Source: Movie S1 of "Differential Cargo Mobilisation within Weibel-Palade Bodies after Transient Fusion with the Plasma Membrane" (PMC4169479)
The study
The authors use live imaging and photobleaching in cultured human umbilical vein endothelial cells (HUVEC) to study Weibel-Palade bodies (WPBs), the rod-shaped secretory granules of endothelial cells, and how their contents and membrane proteins behave around exocytosis.

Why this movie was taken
It follows individual WPBs in a living cell stimulated with 100 µM histamine, which triggers secretion. The cell expresses EGFP-CD63, a membrane protein that marks the WPB membrane and can move within it. This is a single-panel, single-channel epifluorescence view of a small part of one cell; the colours appear to be a false-colour intensity scale (dark blue dim, yellow to white bright). Signal was not corrected for photobleaching. The printed clock runs from -26.70 s to 72.22 s over 200 frames, about 0.5 s apart; its zero was chosen by the authors and is not the time of histamine addition. Yellow arrows were added by the authors to point out places of interest. Scale bar 2 µm.

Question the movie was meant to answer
What happens to the shape, position and EGFP-CD63 fluorescence of individual WPBs, and of their neighbours, during stimulation?

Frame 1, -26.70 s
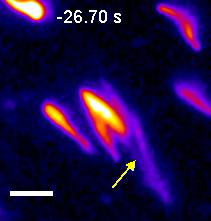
The endothelial cell is holding its Weibel-Palade bodies (WPBs) as intact rods: every granule in view is elongated, typically about 2-4 µm long, with none rounded up and no spreading patch of EGFP-CD63 to suggest recent fusion. From other work, von Willebrand factor (VWF) packed as parallel tubules in an acidic lumen gives the WPB this shape. Histamine acts through H1 receptors to raise cytosolic Ca2+, which drives WPBs to fuse with the plasma membrane. Fusion neutralises the lumen, so VWF unfurls and the rod typically collapses into a sphere, while membrane proteins can escape through the pore.

EGFP-CD63 follows the granule membrane. As both ends of this tetraspanin face the cytosol, its EGFP should be largely insensitive to lumenal pH, so signal changes should mainly report CD63 redistribution, membrane rearrangement or focus.

Near the centre, several WPBs lie side by side, two of them overlapping or touching in a V, with a long, faint one alongside, near the arrow. Its dimness probably means less CD63 or a deeper position. The clock's zero does not mark histamine addition, so the cell may already be stimulated. The movie will test whether a WPB changes shape and loses CD63, and whether close neighbours are affected.

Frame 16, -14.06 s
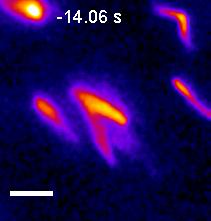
The faint WPB beside the V has probably fused with the plasma membrane and is collapsing. It holds its long, straight form until -18.74 s; by -18.27 s, within a single frame interval, it is broad and diffuse, and its far end then draws in over about 3 s, leaving a diffuse EGFP-CD63 patch against the V by -14.06 s. Once a pore opens, loss of lumenal acidity lets VWF tubules disorder and swell, so the rod loses its internal support and its membrane draws in. In other work, fused WPBs largely stay rod-shaped when the medium is as acidic as the lumen (PMC5558267). Some CD63 may also be leaving, but no clear sphere or spreading has appeared. Focus alone is unlikely: the granules at the right blur as it collapses, yet the V stays sharp, and in earlier frames with the same blur the faint granule was still a rod.

The faint signal earlier described as one WPB resolves into at least two converging strands, so more than one granule may be involved.

The bright neighbours remain rods, so any fusion is granule by granule. Their dimming and blur at -14.06 s look like a focus shift rather than CD63 loss.

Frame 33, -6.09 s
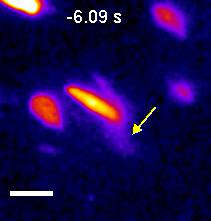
Histamine-driven exocytosis has now probably reached four more WPBs, one after another. The V's dimmer arm broadens and shortens between -14.06 and -13.59 s, the rod at the right edge is a compact oval by -12.65 s, the bent one above it by -11.24 s, and the tapered one left of the V between -9.84 and -9.37 s. Each changes shape within about 1 s, as expected if a pore neutralises the lumen and VWF loses its tubular packing.

Their CD63 fates differ. The dim arm fades almost completely within about 5 s while the rod touching it stays sharp, so its CD63 has probably escaped to the plasma membrane rather than gone out of focus. The right-edge body loses more than half its signal over about 6 s, with a weak haze rising around it, which also suggests escape; the bent one loses less. The left body keeps its total signal while swelling by roughly 15%, so its dimming is mostly dilution over a larger area and its CD63 appears trapped.

The V's brighter arm stays a rod, so its fusion machinery has not fired. The arrowed faint body persists beside it as a short, slowly fading streak. It gains no clear signal as the dim arm empties, so a direct transfer of CD63 between those two is not shown.

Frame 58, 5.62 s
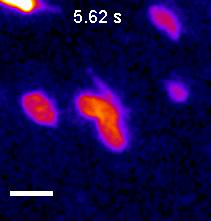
The bright rod has very probably fused with the faint body beside it. It stays a rod through -0.47 s, but at 0.00 s it is already shorter and broader. The faint body begins to gain EGFP-CD63 about 0.5-1 s later and keeps brightening until about 4 s, when the two lobes are similar. Fast collapse followed by slower evening-out fits lumenal neutralisation through the new opening, with VWF swelling, while CD63 diffuses along continuous membrane. The pair's combined signal stays constant within a few per cent, so CD63 is shared between the two granules rather than lost to the plasma membrane.

Lumenal continuity with an already open granule would explain the collapse, and the faint body had already collapsed and dimmed. CD63 transfer between sequentially fusing WPBs has been read as such cumulative exocytosis (PMC5558267). The rod could instead have fused separately with the plasma membrane and bent over its neighbour, but the unchanged total and the signal filling the faint body's footprint make that less likely. The lack of loss suggests that any pore in the faint body is now narrow or closed.

The three bodies that collapsed earlier hold their signal or dim slowly, without refilling. The thin strand above the pair, already present before the fusion, does not brighten obviously as the pair equilibrates, so it is probably a separate organelle.

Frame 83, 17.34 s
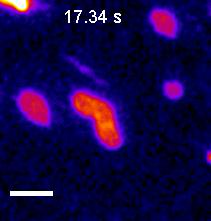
The fused pair has settled into one bent, two-lobed body. EGFP-CD63 is now nearly even across the elbow and the combined signal holds almost unchanged for 12 s, as expected if the tetraspanin diffuses through continuous membrane but has no easy way out. The lobes do not round into one sphere, probably because each still holds a partly condensed VWF mass that resists mixing.

The thin strand above the pair is a separate carrier. It lies against the pair until about 15.5 s, then by 17.34 s has moved clear as a faint, beaded rod roughly 2.3 µm long, well beyond the small drift shared by the other bodies. It may be a CD63-poor, unfused WPB or an endosomal tubule moved along the cytoskeleton.

The earlier collapsed bodies relax slowly: the right-edge one becomes nearly round and the one above it shortens and widens. None enlarges, and the left one shrinks slightly, so this is rounding of a softened granule rather than further VWF swelling. Their signal no longer drops sharply, so rapid CD63 loss is over.

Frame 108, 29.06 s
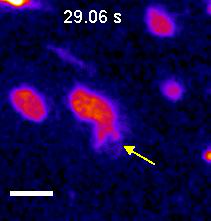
The lower lobe of the merged body has probably opened widely to the plasma membrane. The body keeps its two lobes and bright EGFP-CD63 through 27.65 s, but at 28.12 s the lower lobe has begun to collapse, and by 29.06 s only two dim prongs remain. The upper lobe widens and briefly brightens as the lower one collapses, and the pair's total signal has barely dropped by 29.06 s, so most of the lower lobe's CD63 moved into the upper lobe first. A faint haze then appears around the prongs near the arrow, absent a second earlier, which suggests that CD63 is starting to enter the plasma membrane; VWF may be leaving through the same opening, but it is unlabelled. A focus shift alone would not fork one lobe while the connected upper lobe stays bright, although budding or fragmentation remains possible.

The long delay without CD63 loss suggests that any earlier pore was narrow or had resealed. In other work about a tenth of WPB fusions form a small pore that later closes (PMC5558267). It also remains possible that the pair first fused only with each other.

The thin carrier drifts further away until about 25 s, by roughly 0.7-0.8 µm beyond the shared drift, then slows. The other collapsed bodies show no comparable event, so this opening is local.

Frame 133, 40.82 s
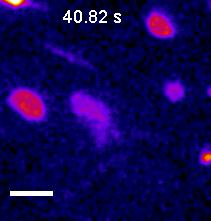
The merged body is now draining its EGFP-CD63 through the opened lower lobe, which strengthens the reading that this lobe joined the plasma membrane. The pair's total signal falls smoothly from 29 s and is about half by 37 s, ending far lower at 40.82 s, while the bent outline narrows only modestly. The oval to its left and the body at upper right keep their signal, so neither bleaching nor a focus shift explains the loss.

As the body empties, a haze builds up around the prongs, strongest within 2 µm of them, peaking at about 35-37 s and reaching lower levels farther out. This is what CD63 spreading from one exit into the plasma membrane should look like.

The upper lobe and the prongs dim in parallel, keeping nearly the same brightness ratio. CD63 therefore probably stays mixed along the shared membrane while the opening itself limits escape, with a time constant of roughly 12 s. The persisting outline suggests that a VWF mass still supports the membrane, though VWF is unlabelled here.

Budding or fragmentation now looks less likely as the main route, since no comparably bright carrier leaves. The thin carrier has largely stalled.

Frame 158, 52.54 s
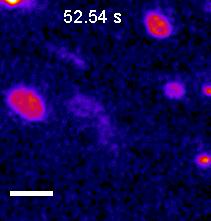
The merged body has almost finished emptying its EGFP-CD63 into the plasma membrane. Its upper lobe fades steadily until it is only slightly above background, while the swollen bodies on either side keep theirs, so bleaching or defocus cannot account for the loss. The narrow, wavering tail stays dimmer than the upper lobe but fades nearly in proportion to it, as expected if the two remain one membrane leaking from a single exit.

CD63 evened out between the two lobes within about 4 s after they joined, yet draining has taken more than 20 s. Escape is therefore probably restricted by the opening or the narrow tail leading to it, rather than by CD63 mobility alone. The haze beside the tail weakens while the level several micrometres away rises to meet it, consistent with CD63 spreading out and diluting in the plasma membrane.

The faint outline left could be membrane still draped over VWF, which is unlabelled. The neighbours' retention suggests narrow or resealed pores. The thin carrier dims and flickers without clear net travel.

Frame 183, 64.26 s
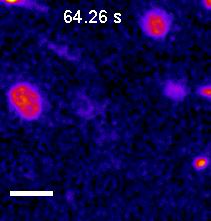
The merged body has now lost almost all of its EGFP-CD63, so its membrane has probably mixed almost fully with the plasma membrane. Tail and upper lobe fade together; the tail is only scattered traces by about 62 s, while the upper lobe lingers as a pale patch barely above background at 64.26 s. The patch outlasts the tail mainly because it started brighter, so it does not by itself show which end emptied first. With so little label left, the movie cannot show whether the remaining membrane has flattened, been retrieved or still drapes VWF.

The large collapsed body to the left stays bright and compact, so bleaching does not explain this loss. The upper-right body softens at its edge after about 62 s, but its area and total signal hold, the small body below it blurs too, and the left body stays sharp. An uneven focus change fits better than further swelling or CD63 release.

The thin carrier persists as a faint rod that has hardly moved, by about 0.2 µm. Its survival suggests that it never shared membrane with the drained pair.

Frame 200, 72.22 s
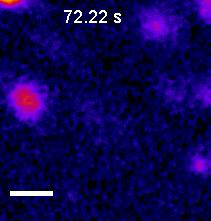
The granules probably undergo no new fusion in these last seconds. Until 68.01 s the collapsed bodies stay compact and hold their EGFP-CD63, and the thin carrier sharpens into a straight, faint rod about 2 µm long, so it is still intact and separate. From about 68.5 s the bodies at the right blur and dim, including the small compact one at lower right, and by about 71 s the left body blurs too; some partly re-concentrate by 72.22 s. This points to a focus shift rather than CD63 release, and the carrier's disappearance cannot be read as fusion.

The upper-right body kept its area and signal until that blur, so it had held on to its CD63.

The merged pair remains almost unlabelled even while its neighbours are sharp, so its loss is real and lasting. Collapsed WPBs therefore had different fates: some kept much of their CD63 for over a minute, probably behind narrow or resealed pores, while the pair shared its CD63 internally and later drained.

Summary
Endothelial cells store VWF as packed tubules that hold each WPB as a rod. From other work, histamine-raised Ca2+ drives fusion with the plasma membrane, the lumen neutralises and VWF unfurls. At -26.70 s all the granules in view are rods. The faint WPB beside the central V collapses at about -18.3 s. The V's dimmer arm follows at -13.6 s and almost empties within about 5 s; three others become ovals between about -13 and -9 s. Each change takes about 1 s or less, but one oval loses more than half its EGFP-CD63 and another almost none. The V's bright rod collapses at 0.00 s and its CD63 then fills the faint body over about 4 s with no loss of total signal, which very probably reports granule-to-granule fusion. The two-lobed body keeps its CD63 until its lower lobe collapses at about 28 s. CD63 then drains from both lobes together, half by about 37 s, while a haze spreads outward, and it is barely detectable by 64 s; its collapsed neighbours keep theirs. A focus shift after 68 s spoils the last frames. Exocytosis here is asynchronous, and membrane-protein release varies between granules.

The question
The movie answers this partly. Shape is clear: rods collapse into ovals within about 1 s (compare -26.70 and -6.09 s). Collapsed bodies mostly drift together; only a thin carrier clearly travels, moving away from the pair by 17.34 s. EGFP-CD63 has several fates: near-complete loss within seconds (the dimmer arm), partial loss then retention, retention with only dilution (the left oval), transfer into a neighbour (0-4 s), or delayed, nearly complete loss (28-64 s). Close neighbours can therefore be affected, but the left oval keeps its signal beside the draining pair (52.54 s). Fusion is inferred, because pores, lumenal pH and VWF are unlabelled; the haze spreading from the lower lobe after 29 s is the most direct sign of CD63 entering the plasma membrane. CD63 transfer between sequentially fusing WPBs has been read as cumulative exocytosis (PMC5558267), and the faint body's earlier collapse fits that. Whether its pore was still open when the rod joined it remains unresolved.

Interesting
1. CD63 evens out between the joined lobes within about 4 s but drains with a time constant of roughly 12 s, both lobes in proportion. The opening, more than diffusion inside the body, may limit escape. The timing is clear, the cause moderately supported. Photobleaching one lobe before and after opening, with TIRF or super-resolution imaging of the neck, would test it.

2. The left oval loses almost no CD63 when it collapses, the upper-right body loses only part, and both hold the rest for over a minute. Their pores may be narrow or resealed, or CD63 may be held back. Retention until 68 s is fairly certain, its cause a guess. Extracellular dye entry, a pH-sensitive lumenal probe and whole-granule photobleaching could separate these, with VWF antibody in the medium reporting release.

3. The thin, CD63-poor carrier leaves the pair without visibly gaining CD63. It may be an immature or unfused WPB, or an endosomal tubule; I am unsure which. VWF and Rab27a co-labelling would identify it, and nocodazole would test for microtubule-based movement.

